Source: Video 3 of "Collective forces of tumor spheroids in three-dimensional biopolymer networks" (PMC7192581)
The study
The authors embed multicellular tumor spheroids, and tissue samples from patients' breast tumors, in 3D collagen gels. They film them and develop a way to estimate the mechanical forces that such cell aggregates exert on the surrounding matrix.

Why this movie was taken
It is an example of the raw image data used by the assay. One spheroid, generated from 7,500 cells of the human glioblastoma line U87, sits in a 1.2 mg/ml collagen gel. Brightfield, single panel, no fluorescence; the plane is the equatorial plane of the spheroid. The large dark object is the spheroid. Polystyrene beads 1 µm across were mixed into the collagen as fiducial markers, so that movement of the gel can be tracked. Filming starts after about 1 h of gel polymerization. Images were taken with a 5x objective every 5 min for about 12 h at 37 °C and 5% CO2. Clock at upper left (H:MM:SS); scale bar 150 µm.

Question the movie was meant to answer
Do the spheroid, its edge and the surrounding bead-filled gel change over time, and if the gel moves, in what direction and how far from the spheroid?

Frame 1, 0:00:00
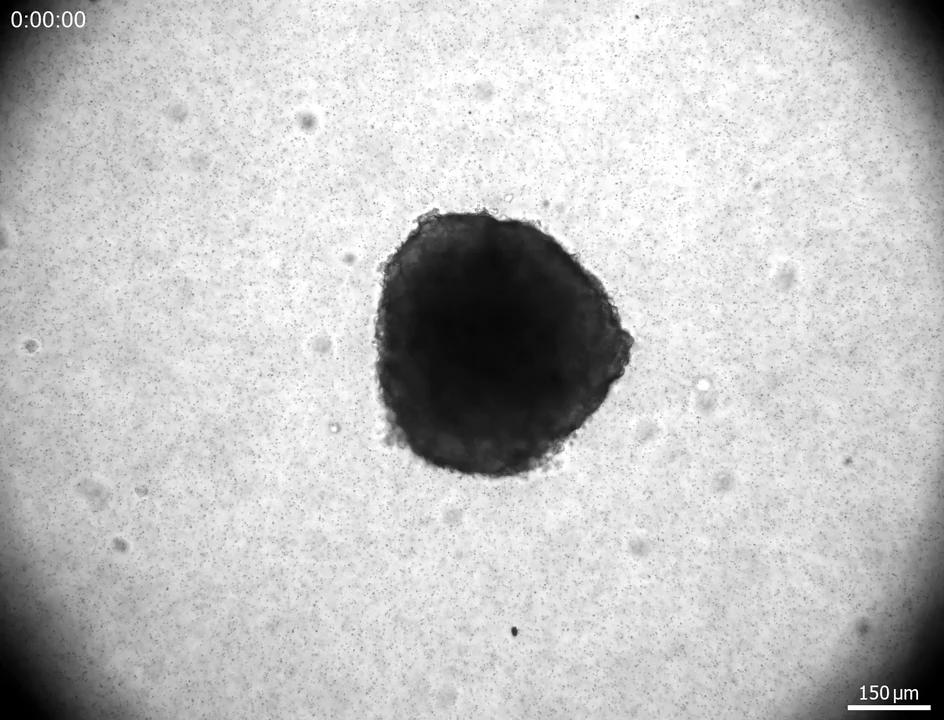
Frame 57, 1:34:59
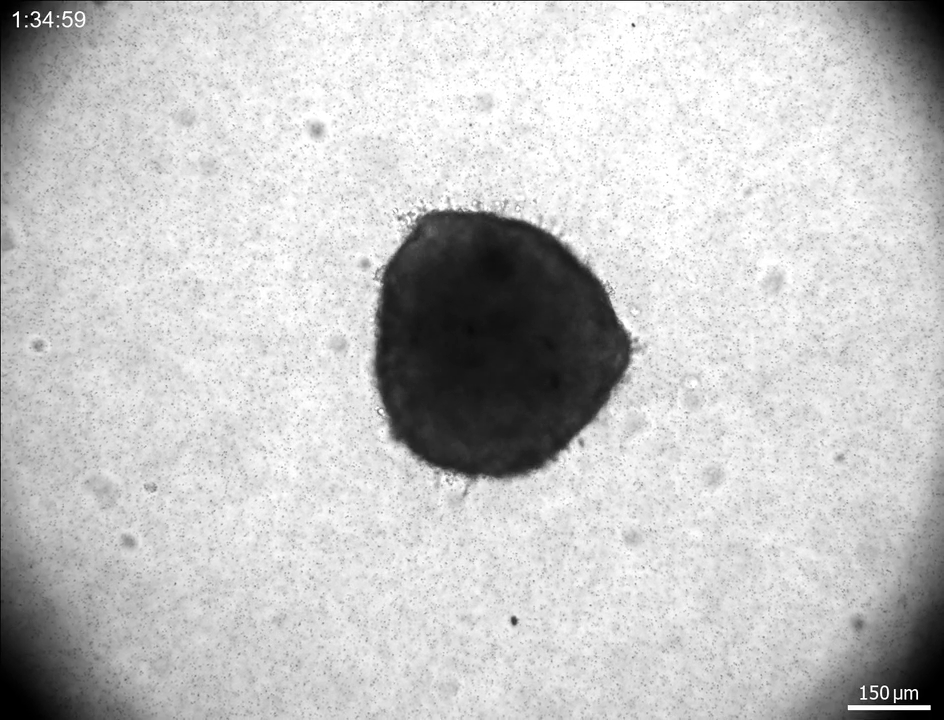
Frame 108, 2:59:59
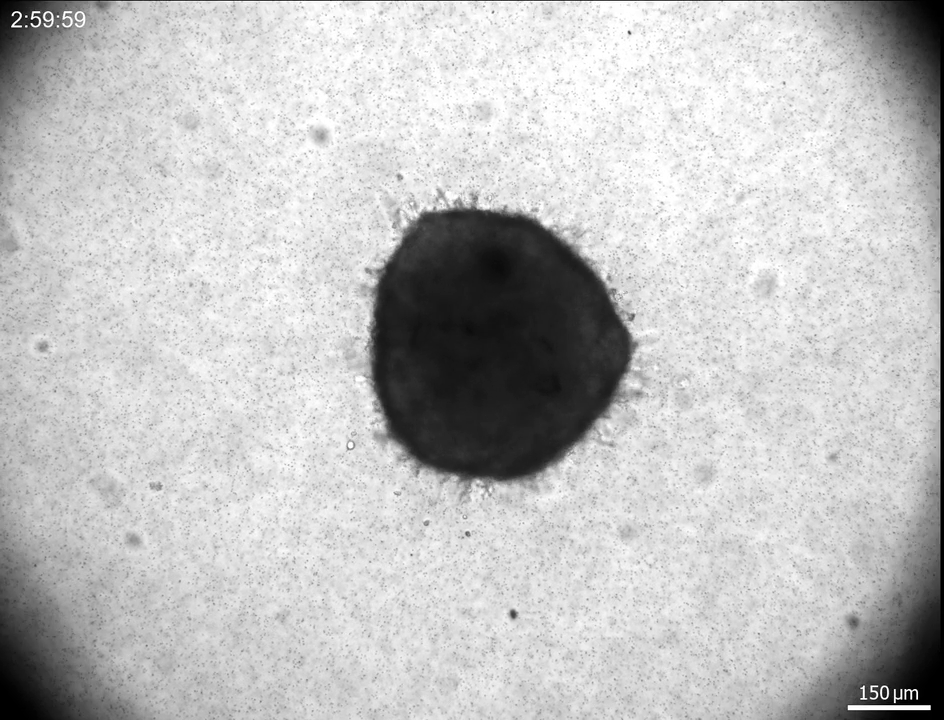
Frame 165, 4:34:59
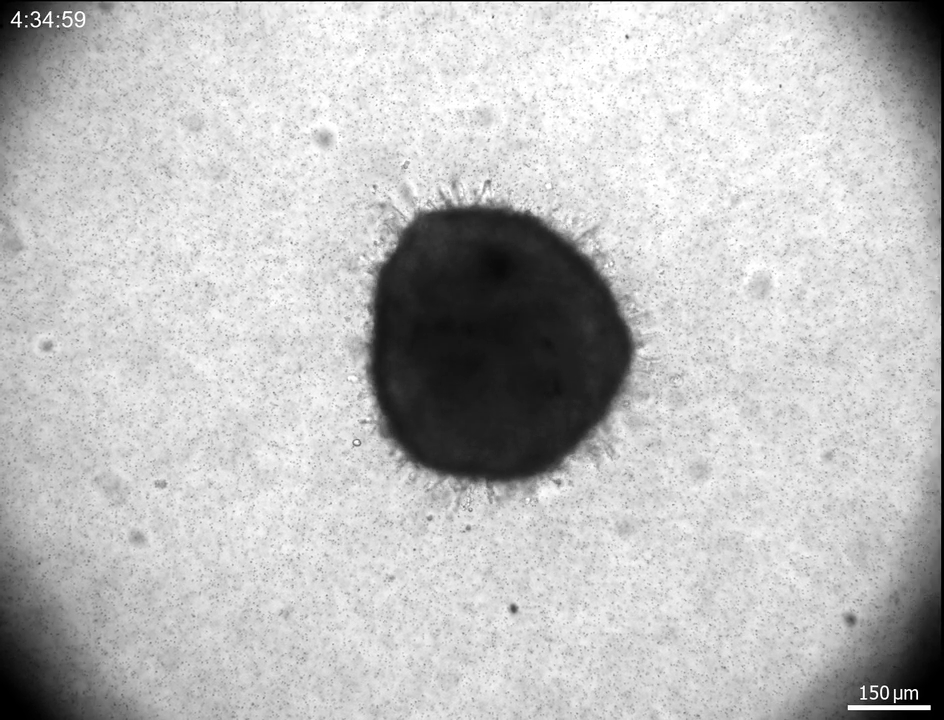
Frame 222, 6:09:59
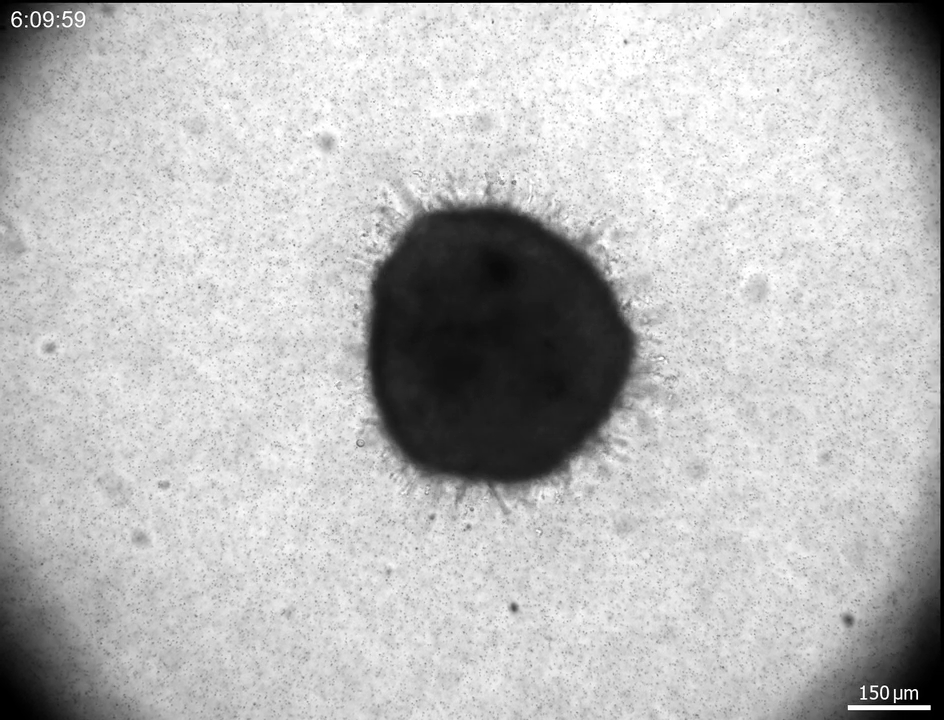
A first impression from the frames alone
The gel's inward speed peaks before any long process is visible at the rim. Seen: gel ~250 µm out moves fastest at 20–40 min (notes: ~18 µm/h), while the rim shows only rounded cells; the first short spikes appear at about 45–60 min. The fringe then grows from ~20–35 µm to 80–90 µm while gel speed falls about ninefold, so fringe length and pulling speed run in opposite directions. Inference: the main pull may come from short adhesions or cortical tension of the coupled surface layer, with the long processes a later response to already tensed, radially drawn fibrils. The notes report that the A172 spheroid draws in its gel with few long processes, which agrees. Alternatives: thin protrusions are below 5x resolution, or part of the early motion is late gelation or settling, since there is no cell-free gel. A speed maximum is also not a force maximum in a stiffening network.

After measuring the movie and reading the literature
Gel moves fastest before long cell processes appear
Around one glioblastoma spheroid the collagen gel is drawn in fastest 15–35 minutes into filming, when the edge already carries a few short extensions but not yet its long fringe, and only about a fifth of the 12-hour displacement is done by one hour, so the long fringe is not needed to start the pull and most of the displacement comes later.

A spheroid of glioblastoma cells pulls the surrounding collagen toward itself and later grows a fringe of long cell processes. The first reader proposed that the gel moves fastest before any long process is visible, and that the main pull may come from short adhesions or cortical tension.

The tests that would settle the mechanism (a cell-free or killed-spheroid gel, inhibitors, labelled actin) cannot be run on these movies. What follows is timing and geometry in one U87 spheroid.

The timing holds. Bead tracking about 70–155 µm beyond the rim gives an inward speed rising from 5–8 to 20–22 µm/h at 15–35 min, then falling to ~2 µm/h by 9–12 h. The early peak is present in 12 of 12 sectors. The motion converges on the spheroid and decays with distance, unlike drift or uniform settling.

The description of the rim needs narrowing. At 20 min about five stubs of 15–25 µm are visible around the whole rim, plus one blurred ~45 µm projection present from the start. So the peak precedes the long fringe (90th-percentile length 19 µm at 20 min, 69 µm at 12 h), not all processes, and finer ones would be invisible.

The interpretation splits. That the fringe is not needed to start the pull is supported. Shrinkage of the whole surface is disfavoured in this spheroid: gel beside the rim comes in 15–17 µm in the first hour while the outline does not retreat in 12 of 12 sectors. Hauling by surface cells fits, as inference. That the main pull is early is not supported: about a fifth of the displacement is done by one hour, and force keeps rising for 12 h. Whether tensed fibres induce the processes is untested.

In three other tracked movies gel moves in during the first hour in 12 of 12 sectors, but the shapes differ. A172 is fastest at the start, stops, slightly reverses and restarts; TNBC and Luminal B peak at roughly 35–65 min. Part of the rim retreats in A172 and TNBC.

The paper plots the early-steep force curves, names an initial contraction phase and shows pulling before filming began; its Fig. 1 fields start at 3 h. The nearest paper, PMC4896628, already reports contraction before invasion, attributed to surface cells, and PMC11069407 reports inward gel around an expanding drug-treated glioblastoma spheroid. What is left is a timing detail in one U87 spheroid: a new case of a known kind, of low interest.

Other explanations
1) Surface or body shrinkage by cortical tension. ~0.15 as main cause in this spheroid. Against: the outline does not retreat in 12 of 12 sectors. For: silhouettes can hide compaction as cells and beads pile up; in TNBC the radius falls 0.9–1.6 µm over the hour and five sectors retreat 3–7 µm (though gel moves 15–20 µm); A172 sectors retreat up to 1.8 µm. Tension within single surface cells is not excluded.
2) Thin unseen protrusions already do the pulling. ~0.4, overlapping the best explanation. For: visible stubs, even motion on all flanks. Not resolvable at 1.83 µm/px.
3) Late gelation, settling or thermal motion. ~0.1 for most of the early motion. Against: convergence with radial decay; in Video 1 fibres already move inward before 60 min. For: no cell-free gel; the initial ramp could include settling or warming; Video 4 opens blurred.
4) Passive poroelastic/elastocapillary response to surface tension (PMC11069407). ~0.15 as a contributor. Against as sole cause: their surface-tension-only model moves spheroid and gel together.
5) Late processes are a response to tensed, aligned fibres. Possible; time order alone does not test it.

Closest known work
Nearest: PMC4896628 (opened in passages): CT26 spheroids in collagen, n = 19. Contraction starts immediately, precedes invasion by 9–12 h, and is attributed to cells on the surface. Same: pull before invasion, surface origin. Differs: their speed accelerates and peaks at ~30 h, against ~0.3–0.6 h here. Left as new: only the U87 timing and the near-rim comparison of gel and outline.
PMC11069407 (opened in passages): glioblastoma spheroids in 1 mg/ml collagen; gel contracts before cells migrate out, even when the spheroid expands (YU252). Differs: untreated controls shrank; mechanism is surface tension plus cell–matrix interaction plus poroelasticity.
PMC2764386 (opened in passages): dispersed fibroblasts; protrusive activity drives early contraction, matrix displacement greater early than later. Differs: single cells.
PMC13738475 (abstract only): fibroblast spheroids pull immediately after embedding.
PMC7854660 (opened in passages): collagen displacement around co-culture spheroids; no first-hour timing found.
Search listings only: PMC13768457, PMC12242829.

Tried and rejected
Repeated frames: images are held ~3 file frames but the series is even, so they do not create the peak. Stage drift: translation fitted per ring and step. PIV failure: median correlation 0.95–0.97 early; synthetic shift recovered. Body shrinkage: no retreat in U87 at four thresholds and 12 of 12 sectors, but partial retreat in A172 (6 of 12 sectors) and TNBC (5 of 12). 'Fringe and pulling run opposite': true for displacement speed only; force grows alongside the fringe. A172 as support: it keeps a short fringe (90th percentile 12–26 µm), but has stubs within the first half hour, no ramp, and its gel stops at ~2–4 h, slightly reverses (about -1 µm/h), then recovers to ~7 µm/h. TNBC also has a broad second plateau of ~8 µm/h for hours, so a monotonic decline is not general. The connected-structure measure misses individual stubs because rim lumps dominate its early maxima; images in checks were read by eye instead, without a blind count.

